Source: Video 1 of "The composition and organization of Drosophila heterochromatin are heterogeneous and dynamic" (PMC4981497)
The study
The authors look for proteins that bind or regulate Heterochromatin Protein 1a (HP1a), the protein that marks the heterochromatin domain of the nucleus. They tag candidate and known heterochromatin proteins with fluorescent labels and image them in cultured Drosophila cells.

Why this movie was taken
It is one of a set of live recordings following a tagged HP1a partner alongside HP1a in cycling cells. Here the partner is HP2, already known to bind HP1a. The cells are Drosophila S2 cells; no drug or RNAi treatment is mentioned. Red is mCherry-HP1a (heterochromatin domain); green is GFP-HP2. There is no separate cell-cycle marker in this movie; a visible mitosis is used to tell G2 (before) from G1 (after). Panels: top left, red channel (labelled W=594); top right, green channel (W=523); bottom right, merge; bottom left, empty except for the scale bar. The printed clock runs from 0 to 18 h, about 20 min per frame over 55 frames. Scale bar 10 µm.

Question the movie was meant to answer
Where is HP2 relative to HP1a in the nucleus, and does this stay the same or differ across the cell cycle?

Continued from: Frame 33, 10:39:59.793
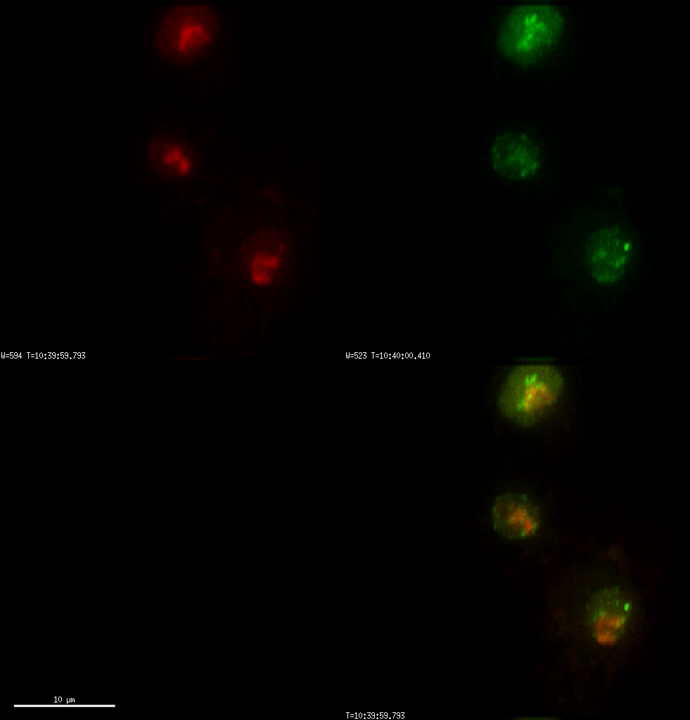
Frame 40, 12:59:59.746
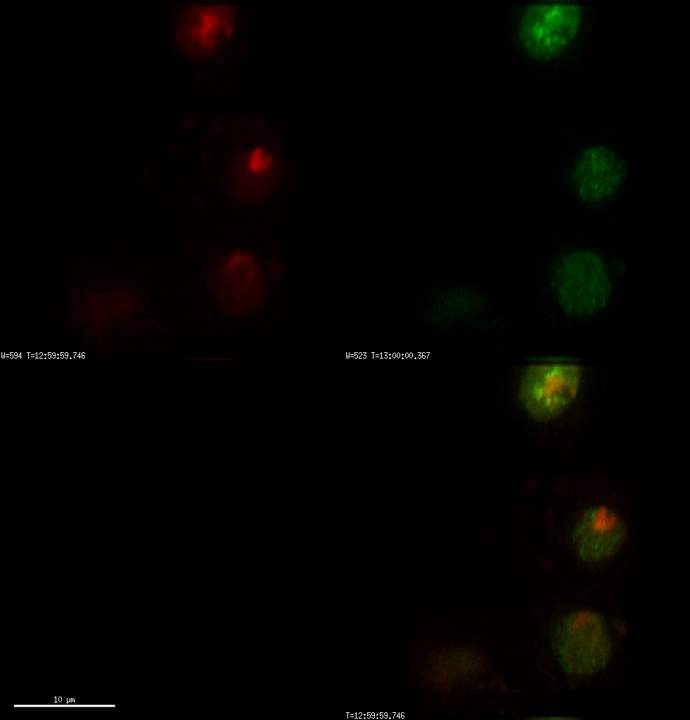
The daughters are now well into G1, gathering their heterochromatin while HP2 loses its concentration on it. Through 11:20 the HP1a blocks were irregular or paired; in the upper daughter HP2 was still about 1.3 to 1.4 times denser on them, while in the lower it was even overall, with foci beside them. By noon each daughter held one compact HP1a domain at the nuclear edge, and HP2 had become a finely speckled nucleoplasmic pool, about as abundant over HP1a as elsewhere. HP2 is therefore not shut out of heterochromatin; it has stopped being enriched there. The upper daughter keeps this for the next hour, as its HP1a block stays sharp. In the lower one, HP1a forms a crescent, then a ring, perhaps around the nucleolus, with a few HP2 foci at its margin. Its HP1a then fades, probably by tilting out of focus.

The upper neighbour keeps strong HP2 foci around HP1a, so bleaching alone is an unlikely cause. HP2 may bind less tightly in G1, or its level may matter, since both nuclei grow while their HP2 thins. The early reloading has thus reversed within about three hours of division, so G1 and G2 do differ here, in one lineage.

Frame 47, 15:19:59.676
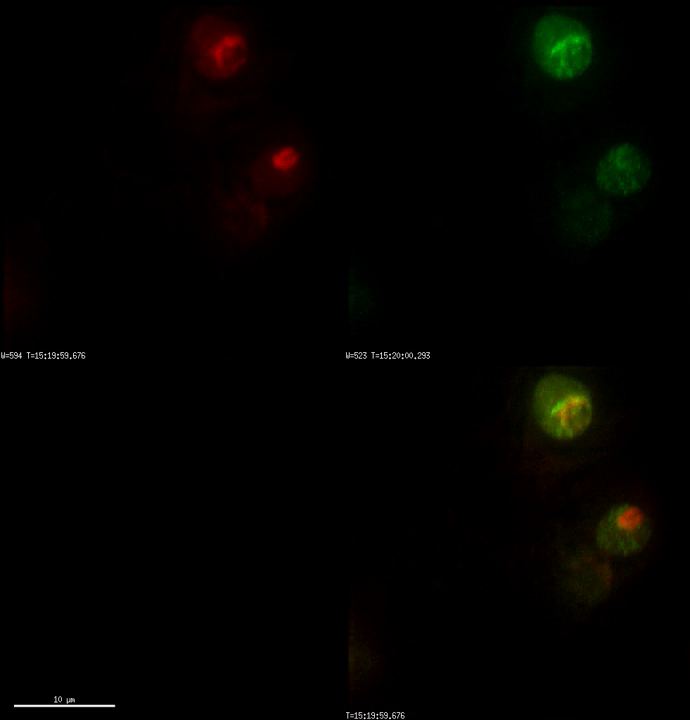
The daughters now part ways: one keeps HP2 evenly spread, while in the other HP2 gathers on heterochromatin again. The upper daughter keeps one HP1a block at the nuclear edge, and HP2 stays a speckled pool, about as dense over the block as elsewhere, with at most slight enrichment beside it.

The lower daughter's HP1a returned as a sharp crescent within 20 minutes, supporting the focus explanation for its fading. Over the next hour, about four to five hours after anaphase, HP2 built up along that crescent and the space it encloses, reaching about 1.3 times its level elsewhere at the same depth. HP2 was sparse inside the space, probably the nucleolus. Its overall level was no higher than before, so scarce HP2 cannot be the whole reason it had been even; a change in binding is likelier, perhaps late in G1 or in S phase, which nothing here marks. That cell then moved toward its sister and blurred, sharpened and blurred again, so its current dimness is not HP1a loss.

The upper neighbour, with no division seen, keeps HP2 in strands lining and partly overlapping HP1a, which changes from an arc to a loop around a dim centre. Its larger nucleus would suit G2, but its stage is unknown, and its higher HP2 level could also explain the contrast.

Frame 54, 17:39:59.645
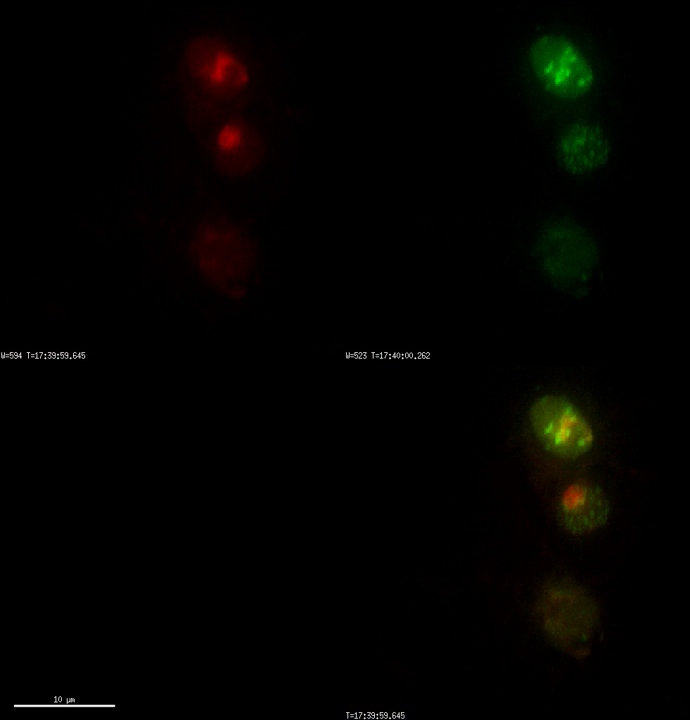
The upper daughter begins to regain a modest concentration of HP2 on its heterochromatin, about seven hours after anaphase. Its HP1a stays in one compact block at the nuclear edge while the cell shifts and turns. HP2 was even over the block through 16:00, then from 16:20 became about 1.2 to 1.3 times denser there than at similar depth elsewhere, mostly along the block's inner side, against 1.3 to 1.5 for the parent. Fine speckles and short streaks still fill the rest of the nucleus. The nuclear HP2 level has not risen, so binding has probably changed, through HP2 modification or competing partners, rather than supply. I have called this G1, but without an S-phase marker I cannot say when G1 ended.

The lower daughter briefly sharpened, showing HP1a as a ring around a dim space, probably the nucleolus, with HP2 in a ring that overlaps it, which fits the return begun earlier there. It then blurred and looked larger, so its weak contrast says little about binding.

The upper neighbour's nucleus became oval and HP2's strands resolved into thicker foci beside and over HP1a, probably through tilting. HP2's G2-like pattern thus persists there, and is only partly restored in the daughters.

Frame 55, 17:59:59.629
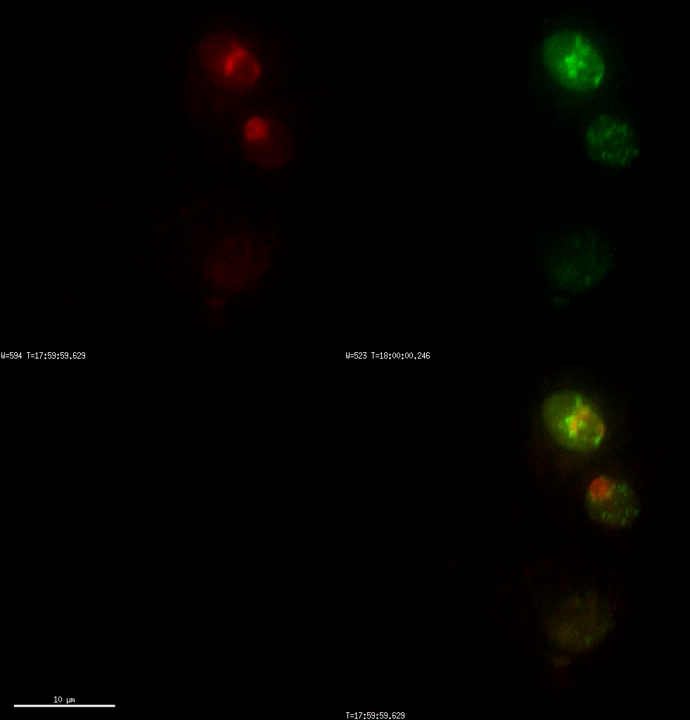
The upper daughter ends the recording, about 8 h 40 min after anaphase, with HP2 only slightly denser on its heterochromatin than elsewhere. HP1a remains one compact block at the nuclear edge, while fine HP2 speckles fill the rest of the nucleus and also reach over the block. The enrichment of the past hour and a half is weaker in this view, so it is modest and may depend on how the nucleus lies. HP2 is probably still bound here more weakly than in the parent.

The upper neighbour keeps HP1a in a loop near one end, with HP2 in branching strands along its inward side and a focus at the nuclear edge. Its pattern changed little, but its unknown stage and higher HP2 level make it a poor G2 control. The lower daughter is blurrier and uninformative.

Within one lineage, then, HP2 is concentrated on and beside HP1a in G2, disperses in mitosis, reloads within about 20 minutes of anaphase, becomes even by noon, and later returns partly in each daughter. More divisions would be needed to generalise.

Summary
HP1a marks compact, repeat-rich chromatin, and its dimers, in other work, recruit partners such as HP2. From 00:00 to about 08:40 the brightest cell kept an interphase nucleus about 7 µm wide, with HP1a in several blocks. HP2 was about 1.3 to 1.5 times denser on HP1a than elsewhere; its foci lay within the blocks, along their borders and, more thinly, in HP1a-poor places. Most changes in layout fit nuclear rolling better than remodelling. Its nuclear HP2 level fell by about 40% before division as the nucleus widened, while a neighbour's held.

By 09:00 the cell had entered mitosis, its nuclear boundary was gone and most of both proteins had spread through the cell. By 09:20 HP1a marked two bars at opposite ends of the dividing cell, with at most a trace of HP2. By 09:40 HP2 had gathered in both daughter nuclei as foci on HP1a. By noon each daughter had one compact HP1a domain, and HP2 was finely speckled and no denser there than elsewhere. Partial enrichment then returned, in the lower daughter from about 13:20 to 13:40 and in the upper from 16:20.

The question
The movie answers this partly. HP2 is nuclear, and its relation to HP1a changes across the one division seen. In G2, HP2 overlaps HP1a more than anything else, also borders it, and forms some foci apart (03:20, 05:40). In mitosis both mostly disperse, and HP1a is enriched on separating chromosomes without clear HP2 (09:20). In early G1, HP2 reloads onto HP1a (09:40 to 10:40), earlier and longer in the upper daughter than the lower. It is then even across the nucleus around 12:00 to 13:00, and later regains about 1.2 to 1.3-fold enrichment. The stage labels are secure only near division, as S phase is unmarked, so the return could be late G1 or S. The lower daughter is often blurred after 14:20, and the strongly labelled neighbour's stage is unknown. Soon after division the daughters' HP2 level matched the parent's just before it and thinned later, so level may contribute to the loss but does not explain the return. One lineage cannot establish a general rule.

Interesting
1. HP2 loses its concentration on HP1a by noon and regains some hours later, without a rise in HP2. Binding may be switched by modification or by competing partners. For another HP1a partner in this study, ADD1, the authors describe loading late in G1 or in S. I am moderately sure of the return, as it occurs in both daughters, but it is small. A PCNA marker, photobleaching recovery of HP2 at each stage and more divisions would test it.

2. HP1a is concentrated on chromosomes at 09:20, before HP2, which follows within 20 minutes. HP2 may need nuclear import or an HP1a platform. I am moderately sure of the order, which rests on one time point, less of the cause. Imaging every minute with import and envelope markers, and with HP1a mutants that cannot bind partners, would test this.

3. Some HP2 foci hold little HP1a, often at the nuclear edge, in several cells before division and in a daughter at 10:40. HP2 may bind other sites there, perhaps through its AT-hooks. I am fairly sure they exist, but not that they are the same sites. Three-dimensional imaging of endogenously tagged HP2, lamin staining, DNA FISH and AT-hook mutants would help.

4. Several HP1a blocks before division became one compact domain per daughter by noon, sometimes around a dark space that may be the nucleolus. Pericentromeres may cluster after mitosis and loosen later. I am moderately sure, given one lineage and unknown depth. Three-dimensional imaging with satellite FISH, fibrillarin and PCNA would test it.

